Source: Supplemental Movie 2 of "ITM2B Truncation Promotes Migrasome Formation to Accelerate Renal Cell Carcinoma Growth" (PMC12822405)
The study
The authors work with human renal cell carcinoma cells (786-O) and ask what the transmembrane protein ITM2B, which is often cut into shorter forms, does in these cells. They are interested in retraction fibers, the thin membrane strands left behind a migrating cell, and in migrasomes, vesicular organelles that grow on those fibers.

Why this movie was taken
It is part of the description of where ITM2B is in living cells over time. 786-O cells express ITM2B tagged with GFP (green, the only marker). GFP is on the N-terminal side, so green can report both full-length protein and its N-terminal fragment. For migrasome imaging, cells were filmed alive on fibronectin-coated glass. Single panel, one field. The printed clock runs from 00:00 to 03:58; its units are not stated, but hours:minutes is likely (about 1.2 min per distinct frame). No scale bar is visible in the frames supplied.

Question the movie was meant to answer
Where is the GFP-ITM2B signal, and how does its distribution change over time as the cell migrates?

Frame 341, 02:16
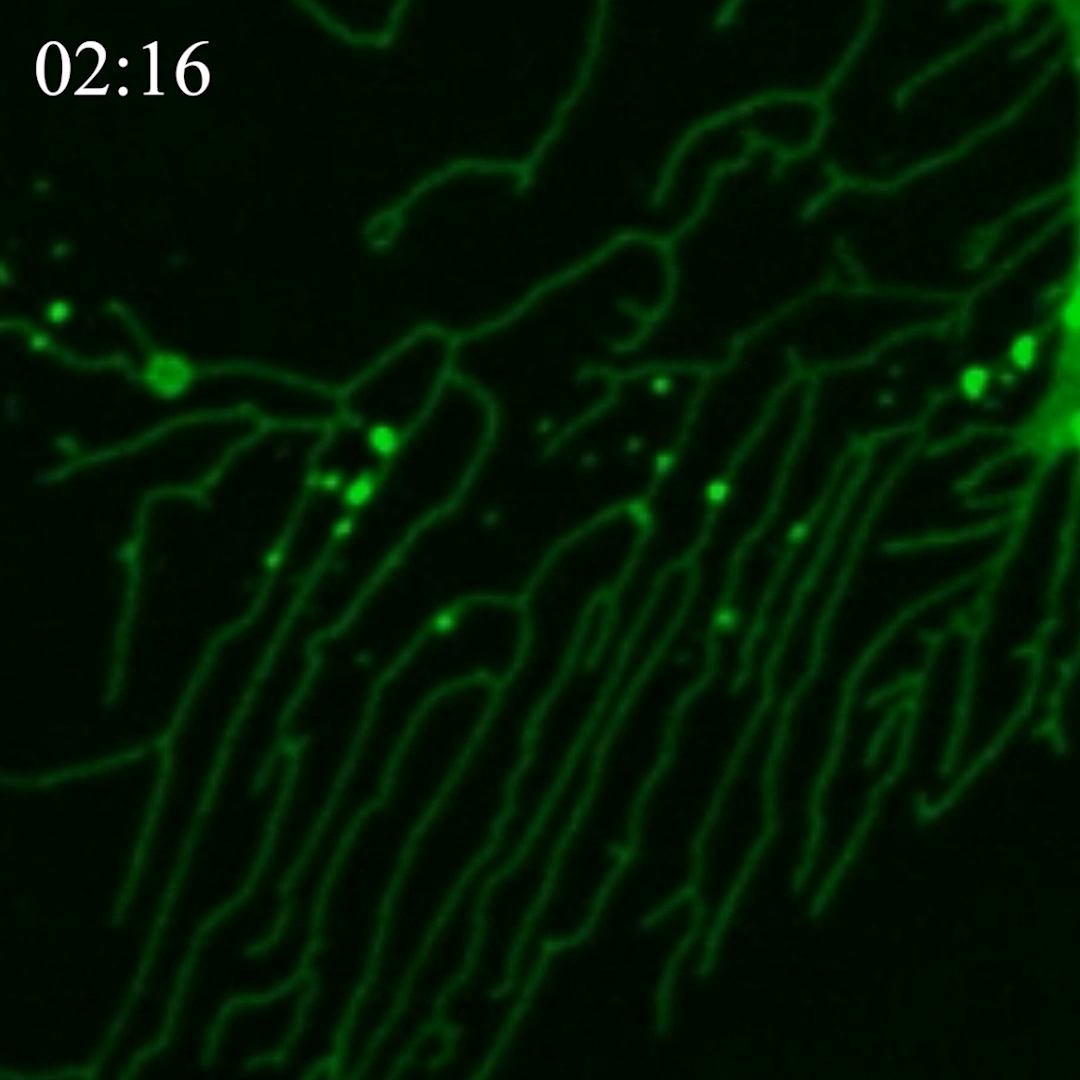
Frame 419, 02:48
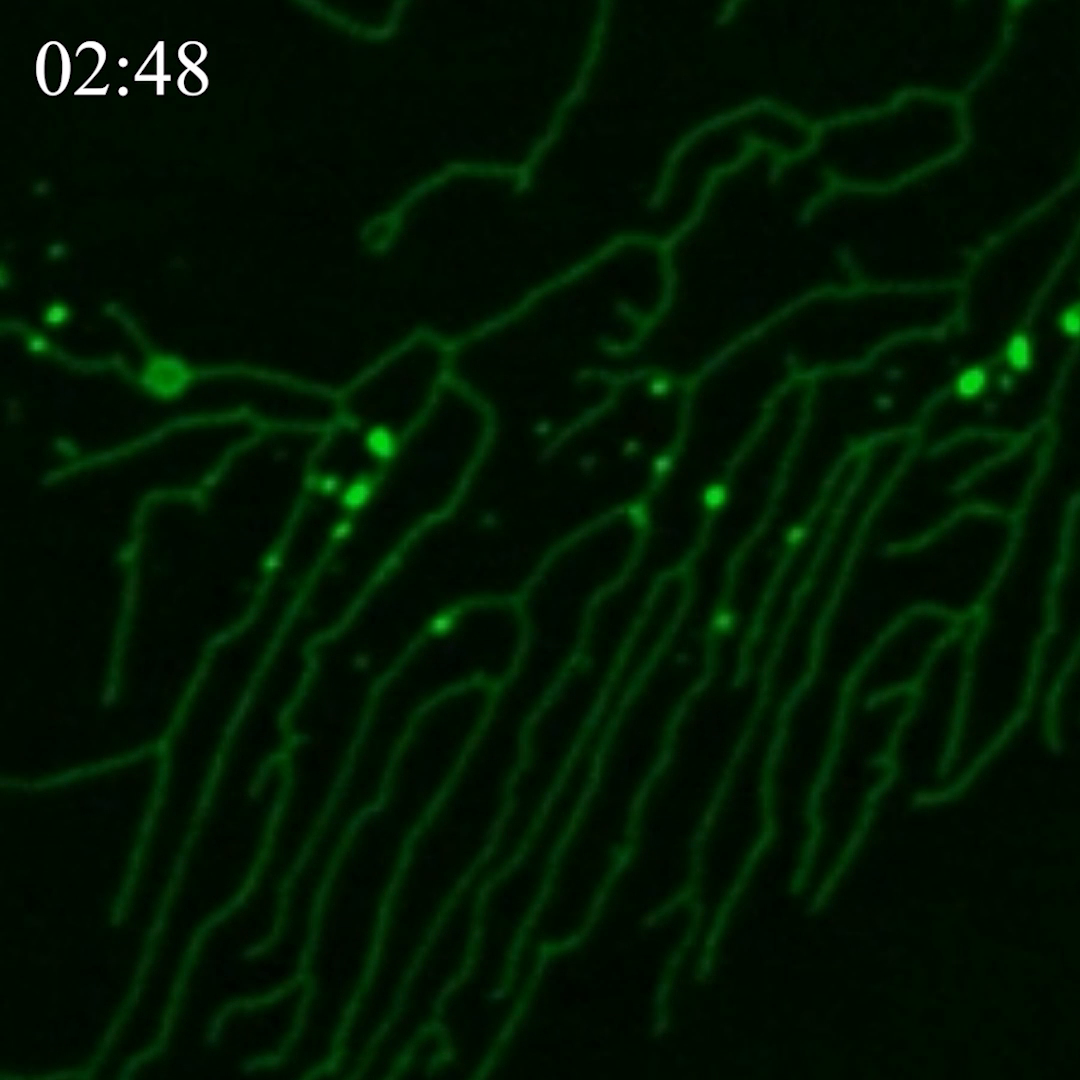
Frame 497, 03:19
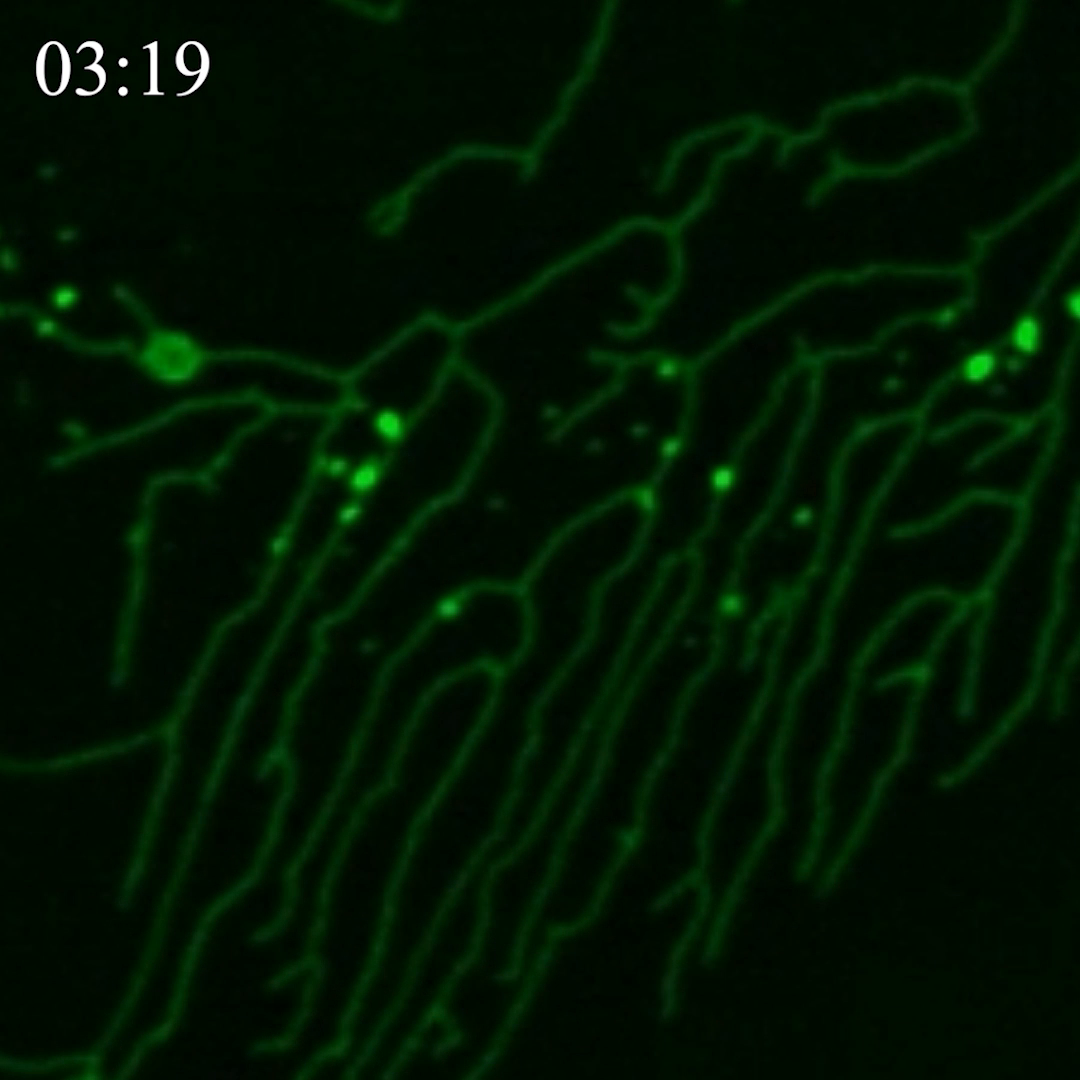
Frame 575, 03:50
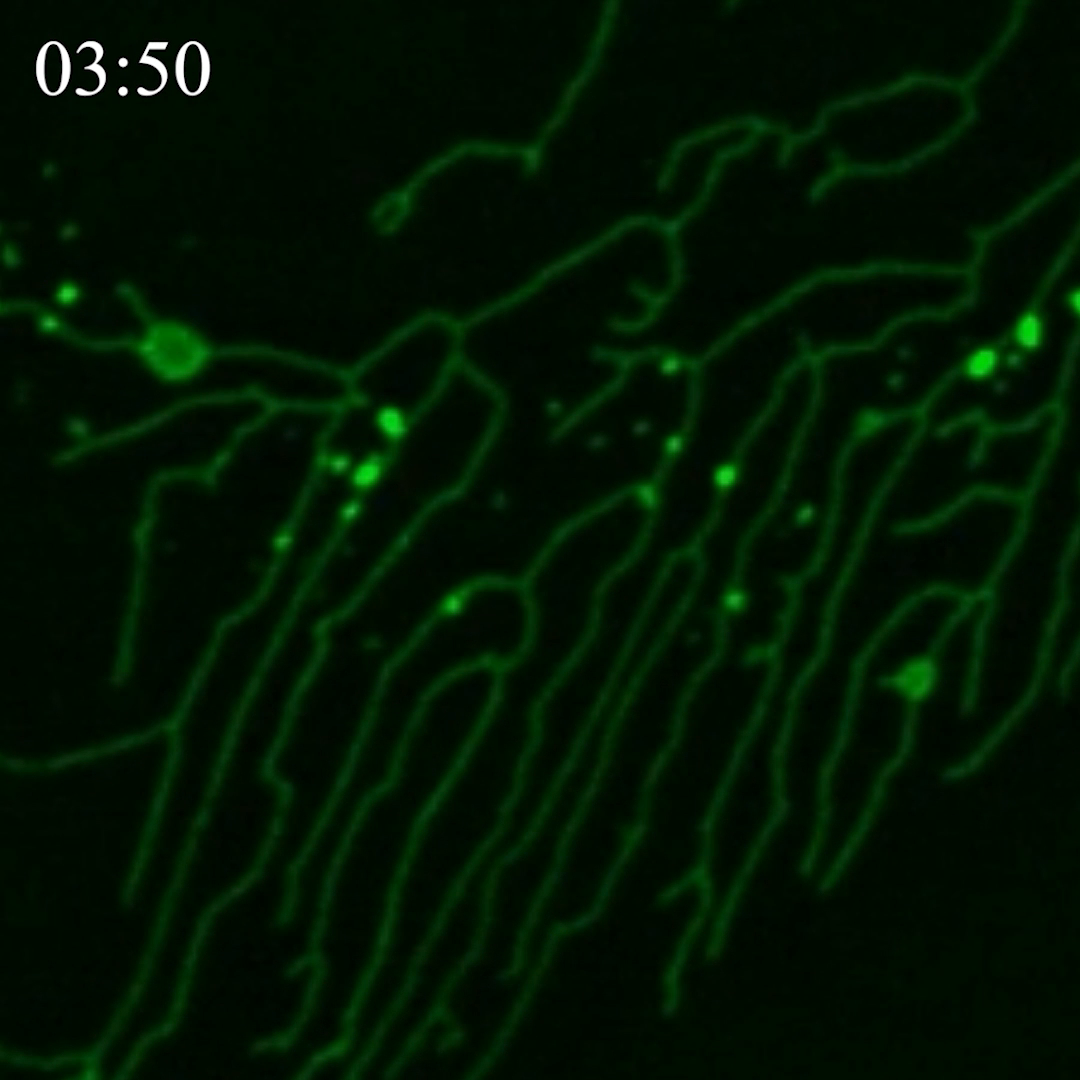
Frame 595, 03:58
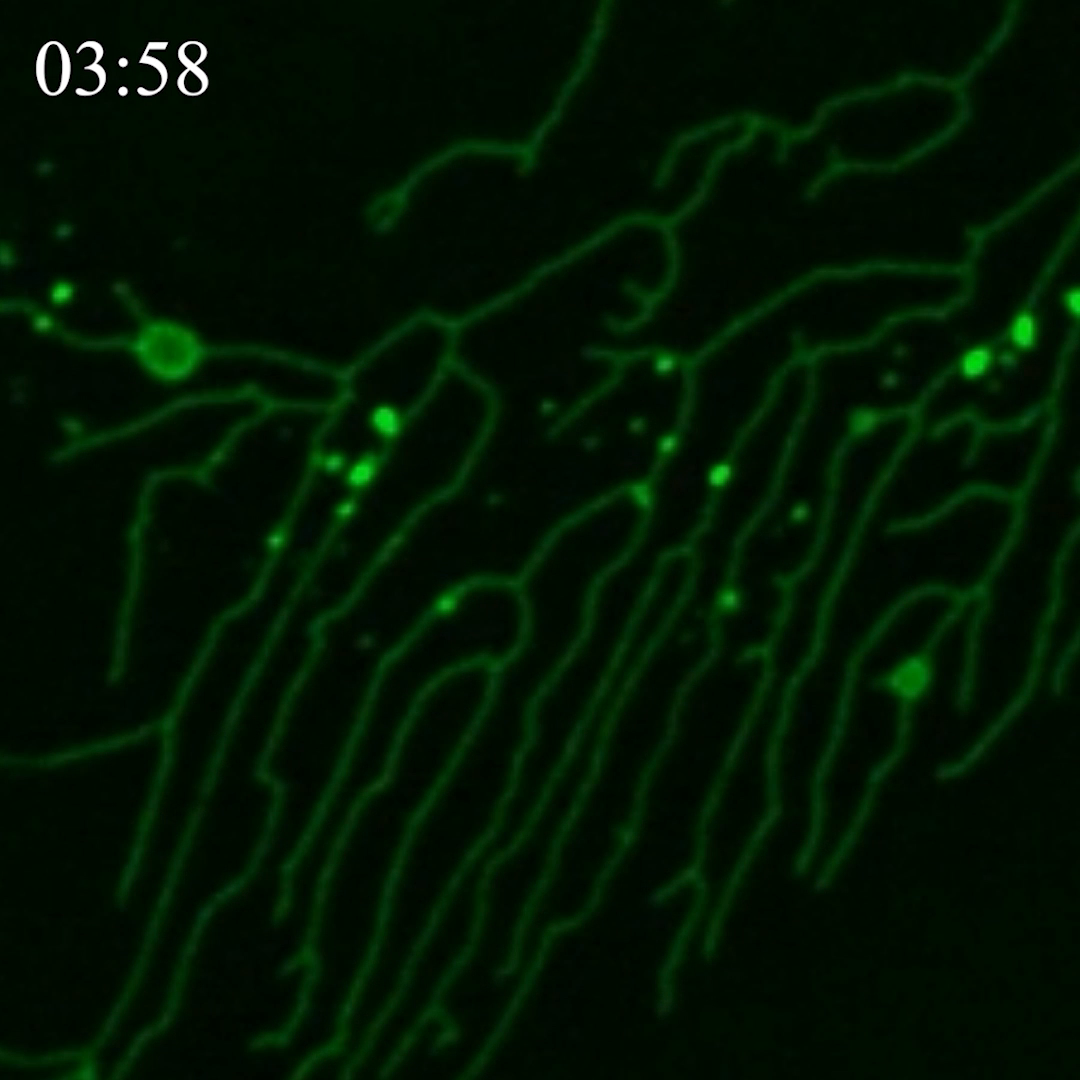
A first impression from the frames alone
A burst of remodelling hits several neighbouring fibers at nearly the same time, about 40 min or more after the cell body left. Seen in frames: within about 03:17-03:31, two short prongs rearrange into one forked branch (03:17-03:24), the recoiled tangle resolves into two separate stubs (03:24-03:31), the corner starts to bulge (clear at 03:31) and the second bead appears at its junction (thickened at 03:24, distinct by 03:31). Older fibers on the far side keep their layout. Inference: these may share one cause, such as a fall in tension when an out-of-view connection to the cell lets go, which would free membrane to collect at junctions. Coincidence, or a local change in focus or medium, is also possible. The notes treat these events separately.

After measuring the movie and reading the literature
Late fiber changes are real, burst not shown
Threads left behind by a crawling kidney cancer cell do swell and rearrange about three hours into the movie, but only 6 of the 26 changes detected after the cell had mostly left begin in that window, so a single coordinated burst is not shown.

When this cell crawls away it leaves a comb of thin fibers. The first reader saw several of the last-drawn ones change between 03:17 and 03:31 and suggested a common cause, a fall in tension. No cause can be tested in this movie; that would need fiber cutting or a tension measurement. What can be tested is the timing.

The individual changes are real. Two prongs merge into a fork between frames 497 and 500, and a recoiled tangle breaks into two stubs by 512. One junction swells, with a first rise at 500-503 and steady growth from 512. A neighbouring corner swells from 515-521. A static bead and image sharpness stay level, so this is not focus or display. A bright dot also appears at 494 on another fiber, shuttles, and is gone by 527.

The burst is not shown. After drift correction I detected 26 remodelling episodes from frame 383 on. Six begin in the proposed window, 15 before and 5 after; the busiest equal window holds nine. Earlier events of the same kind are plain by eye: a branch recoils at 392-398, a loop zips shut at 437-443, a fiber detaches and recoils at 452-482. Far-left fibers also change. Movie 3, the same cell on the same clock, shows no rise.

Some results lean the other way. On the right side, 5 of 16 onsets fall in the window where 2.8 are expected (P about 0.13), and the changed area is the largest of six bins, 820 against 750 just before, then 52. A modest local cluster is therefore not excluded, and the bead, corner and prong root brighten slightly together at 500-503. But only one of 49 automatic junction sites rises strongly then. Signal lost by the prongs does not account for the bead, since the prongs partly recover while the bead keeps growing.

A shared fall in tension is the weakest account. The paper's wide view at 198 min shows the cell still near with fibers running towards it, though one image cannot rule out loss of a single link. Published experiments and theory find that junctions bulge when tension rises.

The plain reading is that branches shorten, detach and fuse one at a time as the abandoned network relaxes, while a few junctions swell as migrasomes do. Loss of adhesion as the trigger is my inference. Junction swelling and moving vesicles are in the source paper; I found no discussion of this late rearrangement in the passages I read. What is left as new is a timed description from one field of one cell.

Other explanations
1. A shared fall in tension when a link to the cell lets go (first reader): about 3%. For: the events are neighbours. Against: no significant clustering; at 198 min (03:18) Figure 3F shows the cell body roughly 30 µm away with fibers running towards it, though one image cannot exclude loss of one link; published work links junction bulging to a rise in tension. Direct test not possible here.

2. A shared local rise in tension or luminal pressure: about 10%. For: small bumps at 500-503 at the bead, corner and prong root; moving or vanishing swellings are known. Against: of 49 automatic junction sites, which do not include the corner, only the bead rises strongly (1.38-fold); the prong root gives 1.08, and one far-left site rises 1.12, so the small bumps are near background.

3. Membrane from shortening prongs passed along the shared fiber to the bead: about 5% as the full account. For: prong box falls 128 to 110 while the bead box rises 82 to 109 by 515-521. Against: prongs recover to about 120 while the bead goes on to 167.

4. Focus, drift, display or video artefact: under 2%.

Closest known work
Nearest, PMC11900186 (opened in passages): bulges form preferentially at retraction-fiber junctions and are driven by increased tension; bulges on tubules migrate to and merge with junctions. Same: bulges at branch points, moving swellings. Differs: hypotonic or pulling challenge, not spontaneous late change, and the sign of tension is opposite to the first reader's proposal.

PMC9950420 (opened in passages): swelling first, stabilised by TSPAN4; a tension jump makes swellings that can move.

PMC12822405 (source, opened): junction swelling and moving ITM2B vesicles.

PMC5674152 (abstract only): fibers eventually break after migration.

Left as new: only a timed description of branch recoil and zipping in one field, with no shown common cause.

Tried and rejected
A low change threshold flagged residual drift along every fiber; replaced by tile-wise drift correction and a higher threshold, which recovers events visible by eye. A synchronous pulse across 49 junctions: not found. Signal transfer from prongs to bead: not conserved. Field-wide trigger in Movie 3 at the same clock: not found.

Limits: the event list depends on threshold and merging; not all 26 episodes were checked by eye; the bead enters it twice (497 and 506); the left bead and shuttling dot were excluded; early entries near the top edge occur while the cell is still leaving. The uniform null ignores changing fiber exposure. The best-window test is weak against a small local cluster, so a modest one is not excluded.

